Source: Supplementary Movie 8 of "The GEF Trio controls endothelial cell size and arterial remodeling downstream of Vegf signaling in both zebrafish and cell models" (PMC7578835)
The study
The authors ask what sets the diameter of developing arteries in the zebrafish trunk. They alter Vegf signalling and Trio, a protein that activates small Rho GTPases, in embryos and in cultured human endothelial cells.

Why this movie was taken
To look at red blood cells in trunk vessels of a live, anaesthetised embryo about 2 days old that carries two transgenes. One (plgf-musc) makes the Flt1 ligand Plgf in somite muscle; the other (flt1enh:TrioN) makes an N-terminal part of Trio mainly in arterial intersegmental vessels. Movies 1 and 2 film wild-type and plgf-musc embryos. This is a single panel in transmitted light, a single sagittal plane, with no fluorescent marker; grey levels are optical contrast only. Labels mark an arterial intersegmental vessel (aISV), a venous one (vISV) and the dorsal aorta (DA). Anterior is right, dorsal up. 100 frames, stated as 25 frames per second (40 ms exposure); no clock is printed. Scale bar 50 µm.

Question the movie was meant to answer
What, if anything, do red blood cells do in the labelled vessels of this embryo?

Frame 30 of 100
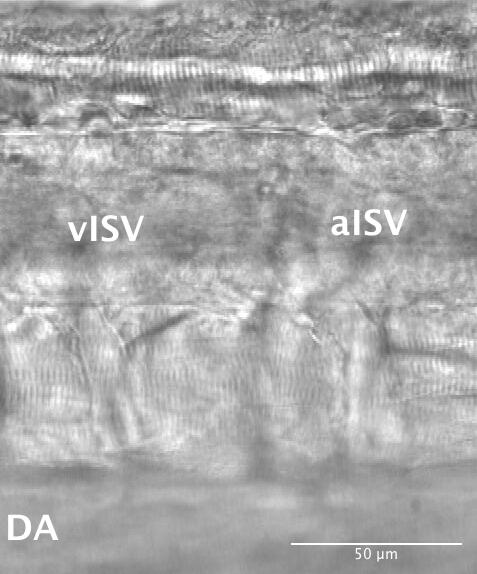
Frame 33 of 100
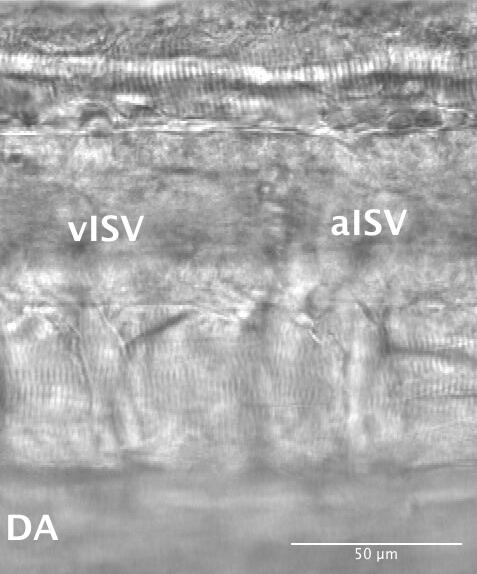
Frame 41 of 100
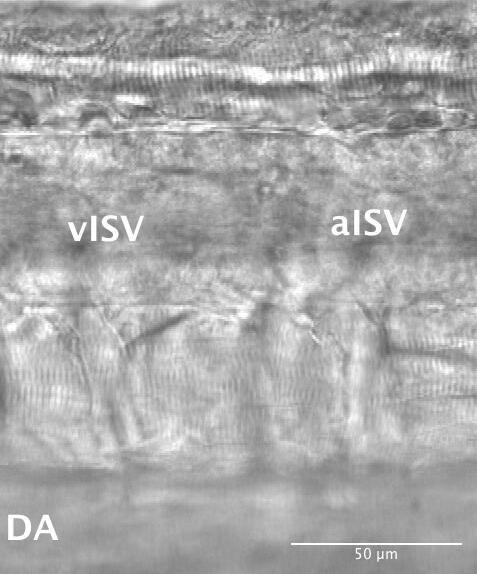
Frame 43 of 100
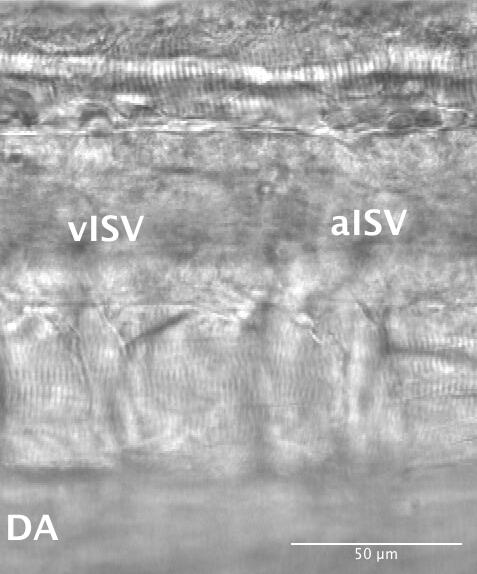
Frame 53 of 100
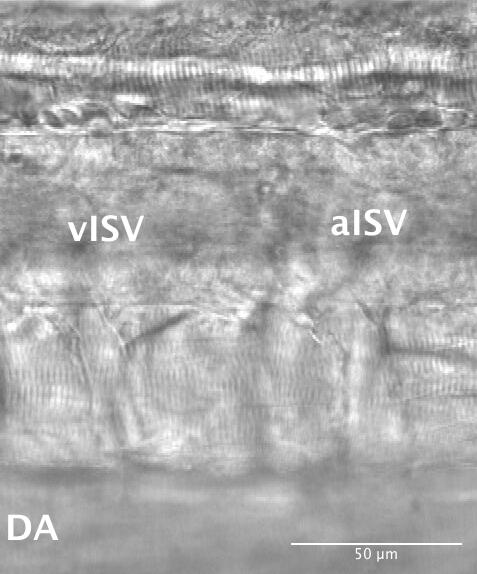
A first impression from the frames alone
Red cells speed up stepwise from artery to vein within the same slow phase. In the slow phase, the cell at the aISV bend creeps at about 30-40 µm/s, the next moves at about 75 and the third at about 100. Cells in the dorsal link run at about 150-200 and vISV cells at about 160-200 µm/s. Steady flow through a single unbranched path would require the lumen cross-section to fall several-fold from the aISV to the link and vein, or extra inflow along the way. A wide aISV feeding narrower downstream vessels is one reading, and it would fit TrioN acting mainly in arterial ISVs. The gradient nearly vanishes in the fast phase (about 250-350 versus 200-400 µm/s), so geometry alone does not explain it. This ratio could serve as a label-free, within-embryo readout of relative calibre, largely independent of heart rate.

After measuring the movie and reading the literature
Artery-to-vein speed jump: probably a side stream
In one zebrafish embryo, red cells between heartbeats moved about two to four times faster beyond the artery's top than inside it, and because a side vessel joins the path there, the jump cannot be read simply as the width of the artery.

What cannot be tested here comes first: neither plasma flow nor vessel calibre is visible in this unlabelled single plane, so the cause of the speed change is inferred, from one embryo.

What is seen: red cells climb the aISV, cross a dorsal link and descend the vISV. In 7 of 7 slow phases with cells in both zones, link cells were faster than aISV cells, for example 52 against 138 µm/s, and 3 of 3 cells followed through both segments sped up. The change is a step near the aISV's top, at 84 µm along the path (74-86). The ratio falls from about 3.0 to 1.3 in the fast phase. The first reader was right about this. The further rise into the vein is not established: 4 of 5 slow phases favour it, but only 2 of 7 whole transits do.

The premise of a single unbranched path is wrong. One cell enters from an anterior dorsal vessel and joins at 86-89 µm, where the step lies; another enters posteriorly and joins the vISV. The paper's dextran images of TrioN embryos also show ISVs joining one continuous dorsal vessel.

Inflow is therefore the likeliest cause of the aISV-to-link step (about 0.6). Link speed fits 0.91 times aISV speed plus 106 µm/s, and on held-out cells an added constant beats a fixed ratio, error 71 against 90 µm/s. The side cell moved at 85 µm/s in slow windows, and 2 of 2 slow-window sums lie within about 1.2 SD of link speed.

Several measurements go against it. Only one cell used the side vessel in 100 frames. Its speed pulsed (50-210 µm/s), so a constant inflow is a simplification, and the fast-phase sum (390) overshoots the link peak (329), though these were not simultaneous. One slow sum falls short. In plgf-musc the best-fit step lies before the posterior junction. A compliant aISV draining into a modestly narrower link would also give a phase-dependent ratio and remains at about 0.22. The wild-type movie, 155 against 159 µm/s, does not separate these.

The step did not repeat in the one movie that could test it, so nothing here ties it to TrioN. The paper gives no speeds in the passages and figures I read. Nearest work, PMC9251365, tracks the same vessels and finds the opposite order of peak speeds at 2 dpf. Using the ratio as a calibre readout is unsafe. This is ordinary network hydraulics, of low interest.

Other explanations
(a) Wide aISV feeding a narrower link, as the only cause: about 0.1. For: reported 2.5-fold wider aISVs in this genotype; no aISV-vISV difference in the one wild-type movie; slightly less lateral scatter of cells in the link (0.75-1.3 vs 1.4-1.7 µm); aISV top and confluence coincide, so position does not separate them. Against: a fixed ratio fits worse (90 vs 71 µm/s); ratio changes 3.0 to 1.3; movie 2, also a wide-aISV genotype, shows no clear step. As a contributor: about 0.5.
(b) Elastic storage in the aISV plus modest narrowing (area about 1.8-fold): about 0.22. Storage damps the pulse and narrowing raises the mean, so this also predicts a phase-dependent ratio; none of my fits excludes it. Storage alone fails, since beat means differ 1.78-fold.
(c) Foreshortening in depth: about 0.05; predicts a constant ratio.
(d) Tracking error or blur: under 0.03; the slope change is visible in the raw kymograph and in 3 of 3 transits.

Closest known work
Nearest: PMC9251365 (opened). Same: red cells tracked in aISV, DLAV and vISV at 2 dpf with diameters. Differs: systolic peaks pooled over fish, junctions excluded; its aISV peaks (about 770-1040 µm/s) exceed DLAV peaks (about 350-540), the opposite order to this embryo.
PMC10721208 (opened): trunk flow model with separate pulsatile pressure inputs at the DLAV ends, so the DLAV is already treated as carrying its own flow.
PMC5747476 (opened): flux conservation at nodes; cells in the DLAV go toward head or tail.
PMC7578835 (source, opened): diameter and perfusion only.
PMC11632009, PMC6294260: seen in search only, not opened.
Left as new: only the description of a phase-dependent step at one confluence in one plgf-musc;TrioN embryo.

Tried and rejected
Lumen width from the motion envelope: half-widths 2.4-4.7 µm without a usable trend; cannot test narrowing. Cell spacing: 1.34 vs 0.80 peaks per 50 µm, which times the 1.78 speed ratio gives about equal cell flux; fits cell-free inflow and narrowing equally. Fast-phase sum test: no aISV or link steps tracked in frames 69-73, so not testable. vISV as a second confluence step: dropped, because 5 of 7 cells were not faster there than in the link. Wild-type speeds in a check used a wrong scale bar row; replaced by a check. Movie 2 automatic linking gave 25 tracks, few per zone, so it is weak evidence.

